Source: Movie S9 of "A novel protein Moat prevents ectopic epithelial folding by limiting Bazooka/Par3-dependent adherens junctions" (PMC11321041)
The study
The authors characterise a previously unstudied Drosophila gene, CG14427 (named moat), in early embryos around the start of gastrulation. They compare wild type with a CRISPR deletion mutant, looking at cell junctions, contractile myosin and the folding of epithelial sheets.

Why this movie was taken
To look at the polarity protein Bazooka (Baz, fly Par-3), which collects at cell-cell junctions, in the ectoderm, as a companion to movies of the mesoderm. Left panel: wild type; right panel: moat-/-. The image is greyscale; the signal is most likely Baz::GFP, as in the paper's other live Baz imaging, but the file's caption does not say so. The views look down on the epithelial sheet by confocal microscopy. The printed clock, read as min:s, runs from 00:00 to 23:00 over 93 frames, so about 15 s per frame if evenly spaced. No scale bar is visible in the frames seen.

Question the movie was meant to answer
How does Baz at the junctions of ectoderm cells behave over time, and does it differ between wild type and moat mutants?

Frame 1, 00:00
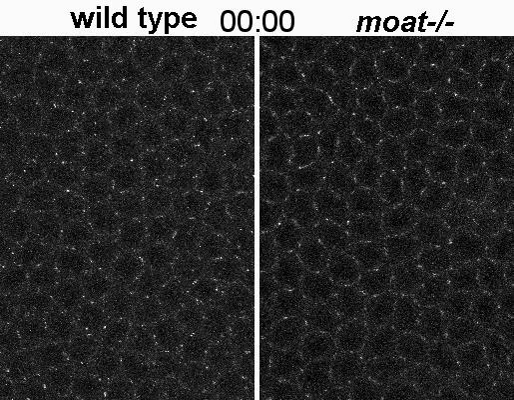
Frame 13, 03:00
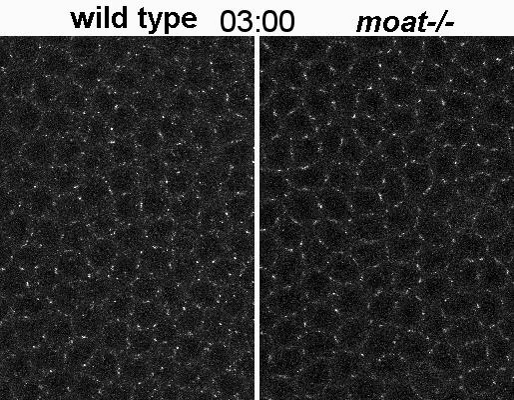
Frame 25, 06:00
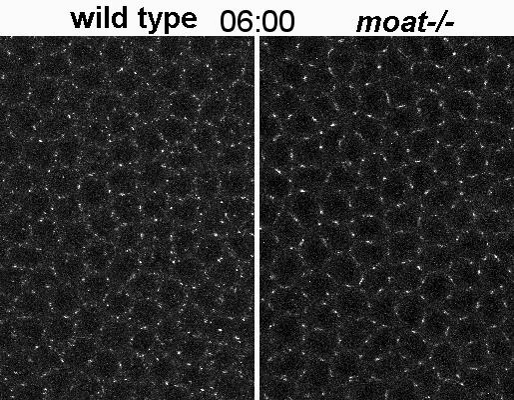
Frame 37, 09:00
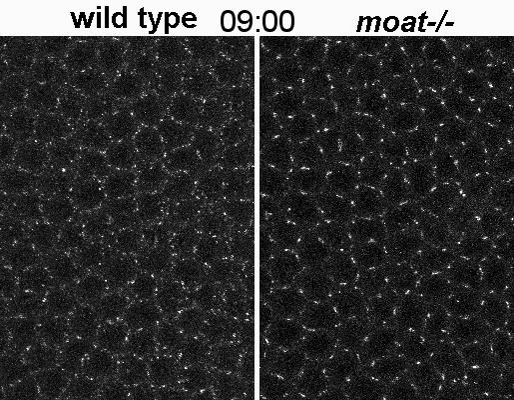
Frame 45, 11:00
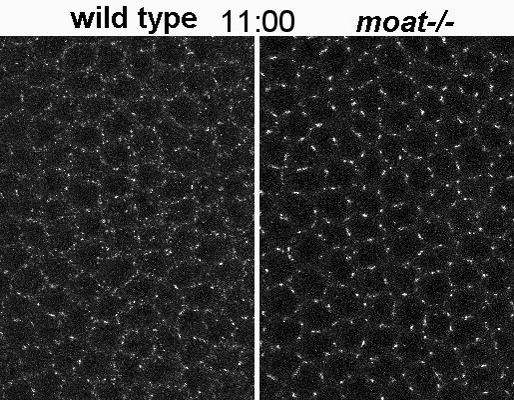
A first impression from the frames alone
Baz border coverage reverses between genotypes: the mutant starts ahead, then coarsens without forming a continuous outline. The frames show moat-mutant cells starting with fuller Baz outlines than wild type. Wild-type borders catch up near 05:00 and become mostly traceable, while mutant borders gather Baz into dots and short bars separated by dim stretches. A simple age offset predicts that both sheets pass through the same states at different times. Over 23 min the mutant never shows the finely beaded, nearly complete outline that wild type reaches at about 15:30-18:30. Inference: moat may limit how much Baz a cluster captures, so that many small clusters can share the border. The gaps form before most of the mutant's apical widening, so stretch alone is unlikely to create them.

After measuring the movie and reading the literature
Without Moat, Baz brightens in clumps, leaving gaps
In one normal fly embryo the polarity protein Bazooka fills in almost the whole cell border over about 15 minutes, whereas in one moat-mutant embryo it starts slightly ahead but then builds up in brighter clumps separated by dim gaps.

Everything here rests on one wild-type and one mutant embryo. No second ectoderm Baz movie exists, and age, optical depth and raw intensity cannot be checked, so genotype as the cause is untested.

Baz normally begins as spots on early epithelial borders and then forms a more continuous ring (review). The wild-type sheet does this: covered border rises from 0.58 to above 0.9 by about 15 min, and unevenness falls from 0.47 to 0.36. The mutant sheet starts slightly ahead (0.65), but its coverage levels off near 0.75 while its peaks brighten from 40 to 69 and unevenness climbs from 0.43 to 0.64. The first reader's reversal is therefore in the pixels. Its time depends on the threshold, from 2 to about 15 min, and at the brightest threshold the mutant leads throughout.

The timing claim mostly holds. By 12 min the mutant gap fraction has gone from 0.02 to 0.16 while cell count fell only 7%. Early on, however, dim stretches keep their signal and clumps brighten; true dimming comes later with widening.

Display gain and blur do not turn one panel into the other, and no clock shift overlays the curves, although the best shift, mutant 8 min older, improves the fit a little. Wild type coarsens slightly at the end. A fixed stage-6 mutant in Fig. 5C shows bright and fairly complete ectoderm outlines, so delay or a later continuous stage is possible.

Two attractive readings failed. Cluster number is not reliably fixed or reduced: the mutant trend falls, stays flat or rises with threshold, and connected objects per cell are about equal late. That weakens "many small clusters share the border", leaving only a lower density of faint beads. Total displayed signal is higher in the mutant early and lower late, so neither an increase nor a pure redistribution is shown.

In mesoderm Baz (S7) brighter clusters repeat but gaps do not, and mutant coverage is higher than wild type. Snail lowers wild-type Baz there, so it is an imperfect control. E-cad (S8) shows a weak late difference.

The paper reports bigger, more intense mutant puncta, proposes that Moat limits their size and density, and prints these ectoderm states in Fig. S4B. Its plotted measure is thresholded mesoderm puncta. What remains new is a number for poorer, more uneven border filling in ectoderm, beginning before most widening, in a single pair. Age- and depth-matched raw stacks from several embryos would settle it.

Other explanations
1. Age offset, mutant older (about 25%). FOR: mutant slightly ahead at start; WT itself begins to coarsen at the end (gap 0.08); Fig. 5C hints that mutant borders look fuller later. AGAINST: shifts of -12 to +12 min never overlay the curves (misfit 1.5 SD at best, +8 min, only modestly below 1.7 at 0); at matched peak height, mutant frame 17 has coverage 0.70, WT frame 85 has 0.94. States outside the window cannot be tested.
2. Different optical depth or projection thickness (about 20%). FOR: acquisition of S9 not specified; 15 s clock matches no stated protocol. AGAINST: similar start, spot width and noise.
3. Stretch as sole cause (about 3%): gaps precede most widening, but stretch probably deepens the late gaps.
4. Display contrast alone (about 2%): rejected for unevenness, not for totals.
5. More Baz at the junction without redistribution: mutant total is somewhat higher early (6.1 v 5.3; 8.7 v 7.9 at frame 49) and lower late (7.2 v 8.1) in displayed units; more cellular protein is opposed by the blot. Early increase is not excluded.

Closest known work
PMC11321041 (source, opened): same genotypes and movie; bigger, brighter Baz puncta and a Moat limit on puncta size are reported. Left as new: a measured lower border coverage and greater unevenness in ectoderm, starting before most widening, n=1 pair. PMC9290619 (opened, passages): Baz puncta normally become a continuous apical ring; matches WT, nothing on moat. PMC7211019 (opened, passages): Par condensates grow and brighten, Par6 and oligomerisation affect puncta number; neuroblasts and cultured cells, no ectoderm border coverage. PMC3817131 (abstract only): junction continuity during contact elongation; relevant to stretch.

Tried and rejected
My first version claimed a fixed number of clusters in the mutant and near-equal totals. Twelve peak settings and three object thresholds show the number trend depends on threshold (mutant falls, is flat or rises), and object counts per cell are equal late; claim withdrawn. A check had already hinted at this: its T20 cluster count rose in the mutant too (205 to 283, then 257). The total reverses sign with time and display scaling is unknown; narrowed. First segmentation merged late mutant cells and was redone. Noise-against-brightness scaling was contaminated by puncta, so not used. Time-shift, matched-height, gain and blur tests are reported above. S8 E-cad gave only a weak difference.

